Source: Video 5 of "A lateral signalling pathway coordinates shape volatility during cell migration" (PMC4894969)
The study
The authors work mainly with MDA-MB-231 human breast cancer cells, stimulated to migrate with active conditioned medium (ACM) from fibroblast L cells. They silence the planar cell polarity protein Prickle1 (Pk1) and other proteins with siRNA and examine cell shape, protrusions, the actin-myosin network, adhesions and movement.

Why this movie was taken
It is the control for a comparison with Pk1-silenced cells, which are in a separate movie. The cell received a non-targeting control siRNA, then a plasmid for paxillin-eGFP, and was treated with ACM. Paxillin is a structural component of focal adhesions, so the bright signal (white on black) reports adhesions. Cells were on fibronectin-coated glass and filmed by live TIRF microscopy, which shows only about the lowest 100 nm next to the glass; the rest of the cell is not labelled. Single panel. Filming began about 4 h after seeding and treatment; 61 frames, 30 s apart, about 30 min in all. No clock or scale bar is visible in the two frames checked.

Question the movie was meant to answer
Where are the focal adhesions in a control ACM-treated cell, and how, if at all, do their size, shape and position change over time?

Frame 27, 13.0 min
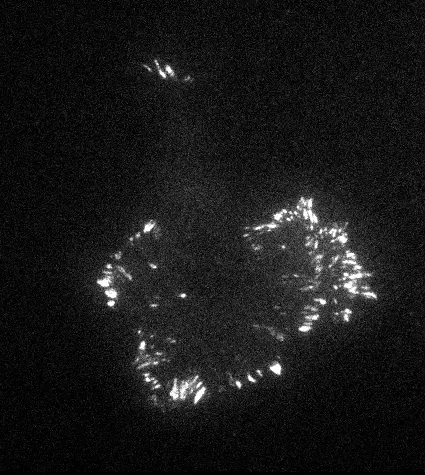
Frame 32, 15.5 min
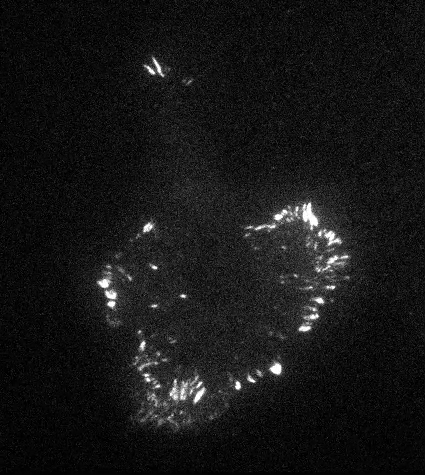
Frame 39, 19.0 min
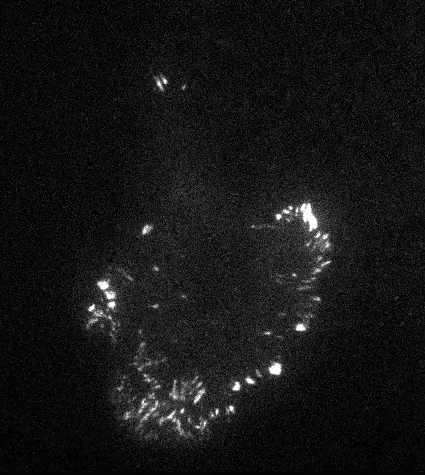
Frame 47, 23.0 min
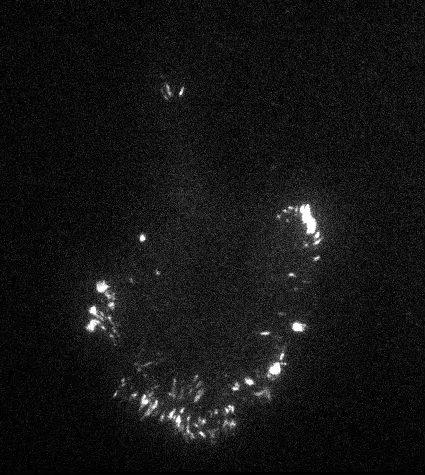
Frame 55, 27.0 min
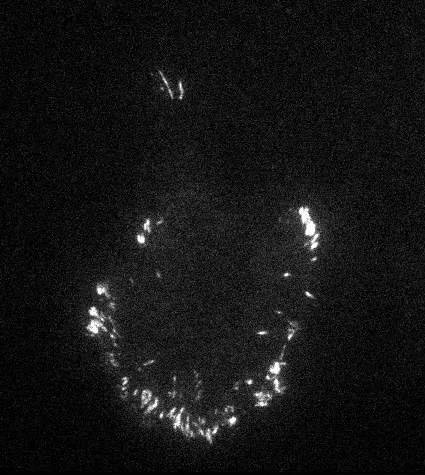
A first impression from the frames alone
Adhesion assembly spreads sideways along the front, like a slow lateral wave. Frames: diffuse paxillin first appears outside the older streaks at the lone-streak-side corner (about 13 to 14.5 min) and broadens along the edge by 15.5 to 18 min. New contacts continue the sequence toward the other corner by about 19 to 20 min, and a patch forms outside the largest adhesion at 22 to 23 min. Sites started earlier are maturing or being pruned while later ones begin. From 1.5 to 7.5 min a similar sideways spread runs along the lone-streak flank toward the tail. Established: laterally travelling protrusion waves occur in several spreading and migrating cells. Inference: what notes 5 to 8 describe as separate site choices may partly be one activation zone moving along the margin.

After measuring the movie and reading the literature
New adhesions spread sideways from separate starting points
In one crawling breast cancer cell, three of five patches of fresh attachments to the glass began at one place on the edge and spread along it in both directions within a few minutes, and the patches stayed separate instead of forming one wave sweeping across the front.

What cannot be tested here comes first: there is no membrane or Rac reporter and only one cell per condition, so the cause is open. Neither event measured in the Pk1-silenced cell repeats the two-way pattern (0 of 2).

The first reader saw adhesion assembly creep sideways along the front of a control cell and suggested one activation zone travelling from corner to corner. The creep is real; the single travelling zone is not supported.

At the front, new paxillin rises first near the lone-streak corner at about 13 min and later on both sides, reaching about 3 min of delay at each end of a stretch of some 130 pixels, roughly 18 micrometres. A blob brightening everywhere at once can fake this, because dim flanks cross a fixed threshold late. I therefore timed each position by half of its own rise. Three of five patches in this cell keep a two-way order: the front patch, the right lobe and the early left flank. The mid-left patch is weak and the patch beside the largest adhesion fails. Fixed thresholds gave weaker results for some patches and two false foci in the right lobe.

The continuation toward the largest adhesion has a step. The spread stalls near 16 min, and the next stretch of margin stays close to background until about 20 min while its neighbour brightens strongly; the late patch then appears near 21 to 22 min. Some faint haze does creep into the gap, so a thin protrusion crossing with little paxillin is not excluded. Drift, focus and splices do not explain the pattern.

In the Pk1-silenced cell a patch widens by eye but fails the test, and another edge fills in a one-way order. The actin control movie is too short and noisy.

The paper describes adhesion formation, maturation and turnover. Fig. 5a shows this cell at three times, Supplementary Fig. 4 gives rates, and Fig. 1 kymographs run across the edge; none that I viewed gives order along it. Travelling protrusion along an edge is known, most closely in keratocytes on sticky surfaces, and GTPase waves are known in this cell line, running front to rear.

My reading is local protrusions that widen both ways with adhesions built beneath them, shown for three patches of one cell; the signal behind them is inference. The deciding test is the same timing map with a membrane or Rac reporter in many control and Pk1-silenced cells.

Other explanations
1) One activation zone travelling from the lone-streak corner to the largest adhesion (first reader). FOR: the start times the reader named do run in order, and faint haze creeps into the gap. AGAINST: the first patch spreads equally the other way (linear R2 0.04) and the gap lasts about 5 min. The late patch does not itself prove a separate centre, since its V fails. A signal invisible to paxillin could cross. About 15%.
2) Threshold artefact: a blob brightening everywhere at once. AGAINST: half-rise times keep the V in 3 of 5 patches. FOR: it explains the two false foci in the right lobe. About 5% for the three patches.
3) Independent random nucleation. AGAINST: order within the three patches. It remains open for the late patch, the mid-left patch and the Pk1 upper-left patch, and for the relation between patches. About 5% for the three patches, higher for the rest.
4) Drift, focus or splice. AGAINST: shifts at most 0.5 px, neighbouring margin flat. Below 1%.

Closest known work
NEAREST: PMC3086868 (passages read): travelling waves of protrusion along the leading edge of keratocytes on high adhesion, period 100-400 s. Same: protrusion travelling along the margin. Left as new: only the paxillin timing map of isolated, two-way widening patches in an MDA-MB-231 cell.
PMC6091976 (passages read): cites Dobereiner et al. 2006, 'Lateral membrane waves constitute a universal dynamic pattern of motile cells' (title only, not opened).
PMC7380942 (passages read): propagating Rac1/RhoA waves in MDA-MB-231; same line, but from front to rear.
PMC2535565 (passages read): new YFP-paxillin adhesions form in lamellipodia; front-to-back order in the passages read.
PMC4167701 (passages read): lamellipodial cycles mature filopodial adhesions; no edge wave in the passages read.
PMC3206032 (abstract only): ventral actin waves recruiting integrins.

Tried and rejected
One-way wave across the whole front: a fit over s 20-196 gives R2 about 0.9 but bridges the 5 min step. Withdrawn after the half-rise test: two starting points in the right lobe, two-way growth of the late patch, and repetition in the Pk1-silenced cell. Automatic contours failed for the left flank in a check and lost edge angles in the Pk1 movie in a check, so straight chords were used there; these are crude and include older adhesions. Edge-velocity map of YFP-actin: too noisy. Neighbouring bins are correlated, so permutation p-values are too small and serve only as guides. Needed and not possible here: membrane or Rac reporter, and more cells.

